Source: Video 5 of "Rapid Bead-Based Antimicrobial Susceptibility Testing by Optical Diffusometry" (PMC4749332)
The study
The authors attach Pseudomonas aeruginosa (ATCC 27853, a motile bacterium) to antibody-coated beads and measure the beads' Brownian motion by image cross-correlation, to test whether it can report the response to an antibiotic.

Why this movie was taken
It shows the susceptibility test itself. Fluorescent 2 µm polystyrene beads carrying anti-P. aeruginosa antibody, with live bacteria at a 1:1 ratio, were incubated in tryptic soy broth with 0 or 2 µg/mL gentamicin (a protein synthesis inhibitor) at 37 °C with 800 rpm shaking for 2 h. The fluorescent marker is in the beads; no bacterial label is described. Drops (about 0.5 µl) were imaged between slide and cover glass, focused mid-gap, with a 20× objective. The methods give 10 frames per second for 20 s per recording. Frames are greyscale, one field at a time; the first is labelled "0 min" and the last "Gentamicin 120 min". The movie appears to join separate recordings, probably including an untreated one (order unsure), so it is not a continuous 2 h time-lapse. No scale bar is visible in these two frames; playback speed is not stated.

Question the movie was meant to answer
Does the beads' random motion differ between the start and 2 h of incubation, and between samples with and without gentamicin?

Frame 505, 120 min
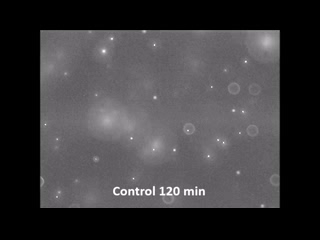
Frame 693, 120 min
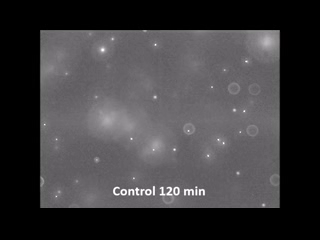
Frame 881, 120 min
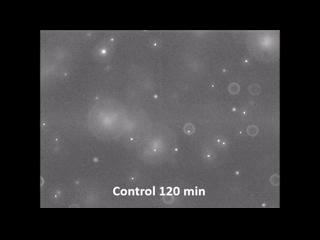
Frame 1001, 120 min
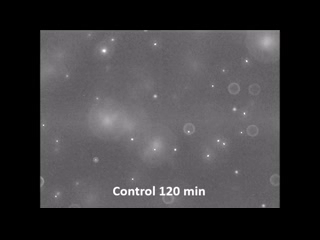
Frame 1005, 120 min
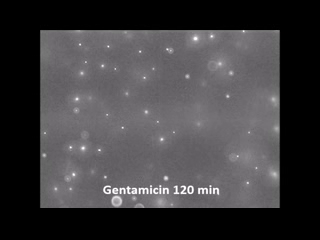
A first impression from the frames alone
One untreated bead circles repeatedly and reverses its sense of rotation. Seen: this bead makes about two and a half counterclockwise turns, loops irregularly, then makes about four clockwise turns, while nearby beads only jitter. Established: Brownian steps carry no lasting handedness, and P. aeruginosa swims by switching the rotation of a polar flagellum. Inference: a captured live cell pushes the bead off-centre and its motor switches, so motility survives capture and 2 h of incubation. At low Reynolds number, reversing both thrust and torque on a rigid bead-cell pair should send it round a similar circle the other way, and the similar radius and speed before and after fit that. The cell itself is not visible.

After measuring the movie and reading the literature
A captured bacterium drives a bead in reversing circles
In the untreated sample at two hours, 1 of 26 tracked beads goes round in small circles, backs along its own path and then circles the other way, as expected if a live bacterium is stuck to it; the paper already reports circling beads, and only the change of direction, whose cause is untested, is extra.

What cannot be tested here comes first: no cell or flagellum is visible, and there is no non-motile or switching mutant, so the cause is inferred.

In the untreated sample at 120 min, 1 of 26 tracked beads does not jitter like the rest. It travels on smooth arcs, counterclockwise by about two net turns in a broken way up to about frame 748, then clockwise by about four nearly uniform turns. Its motion concentrates in one circular frequency (0.70) more than in any of 93 other beads in the movie (at most 0.374) or 3,000 simulated Brownian tracks (at most 0.301). Its neighbour does not follow, and its halo moves with its core, so drift, flow and tracking error are poor explanations.

The path folds back on itself, clearly at frame 568 (ratio 0.11; lowest other bead 0.16). Fold-backs near 598, 724 and 736 are no stronger than chance ones in other beads. Speed and radius match between senses in the best windows only and differ several-fold in others. Net turning of heading, the first reader's suggested test, does not separate this bead.

In S2 the bead labelled with one live bacterium also circles and changes sense, though its clockwise part is only about a quarter turn; the beads labelled with two, three and four live cells do not circle. None of 199 cell-free or dead-cell beads circles by the same measure: 0 of 4 in S3, 0 of 195 in S4. Inference: an attached live cell drives the bead, and reversal of its motor reverses push and turn, which at low Reynolds number makes it retrace its arc. P. aeruginosa switches motor direction without bias, about every 1.2-1.4 s on average in tethered cells. The last clockwise stretch, about 8 s, is long for that, and the bead is two to five times brighter than neighbours, so several cells or a bead cluster remain possible.

The source paper already says beads with live bacteria were seen 'circling, rolling, and spiraling' and points to thrust and orientation of bound cells. It mentions no reversal, plots no track and does not point to this bead. Helical paths of bacteria-driven beads, with interruptions, are also known. What is left is modest: the sense of circling can change, with fold-back, in one bead here and one in S2, and at least one bead appears still driven at 2 h, when mean diffusivity in that condition had fallen to about 23%. Labelled cells, a non-motile strain and a switching mutant would settle it.

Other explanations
1. Two or more attached cells pulling against each other, dominance shifting. For: brightness, irregular middle part, long clockwise run, several cells per bead at 120 min in Fig 6A. Against: the S2 bead labelled 1 live cell also changes sense; competition need not retrace the path. About 25%.
2. Bead or complex tethered to glass and swung by a live motor. For: small orbit about a slowly moving centre. Against: centre wanders about 2-3 px in 20 s. Depth is unknown. About 10%.
3. Free swimmers, local flow or stage motion. Against: the neighbour about 15 px away does not follow. About 3%.
4. Brownian chance, tracking or compression. Against: 0.70 versus at most 0.301 in 3,000 simulations and 0.374 in 93 beads. Under 2%.

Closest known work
Nearest: PMC4749332 (source, read): same beads and strain, reports circling from attached live cells; no reversal mentioned.
PMC4817248 (passages read): unbiased forward-backward switching of free cells and clockwise/counterclockwise switching of tethered P. aeruginosa; no bead cargo in those passages.
PMC5604384 (passages read): beads driven by attached bacteria trace helices from near-constant force and torque, with interruptions modelled as tumbles; no retracing in those passages.
PMC5389350 and PMC7699397 (passages read): same group's later assays; motility raised, no circling reversal in those passages.
Abstract only: PMC6023875, PMC13584743.
Left as new: only the change of circling sense with fold-back, in 1 bead here and 1 in S2.

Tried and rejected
Cumulative turning of heading, the first reader's proposed test, does not discriminate; replaced by the rotary spectrum and phase about a moving centre. Drift, neighbour motion, duplicated frames, and a core moving inside a static halo were tested and rejected. 0-min bead 16 (0.374) was rejected as a second circler. No physical scale adopted: no scale bar. The fold-back score was not run on S3 or S4, so for S2 the only comparison is the main movie's beads at a different sampling rate; its 0.16 equals the lowest of those. The plotting part of a check crashed after the statistics were printed and was redone in a check.

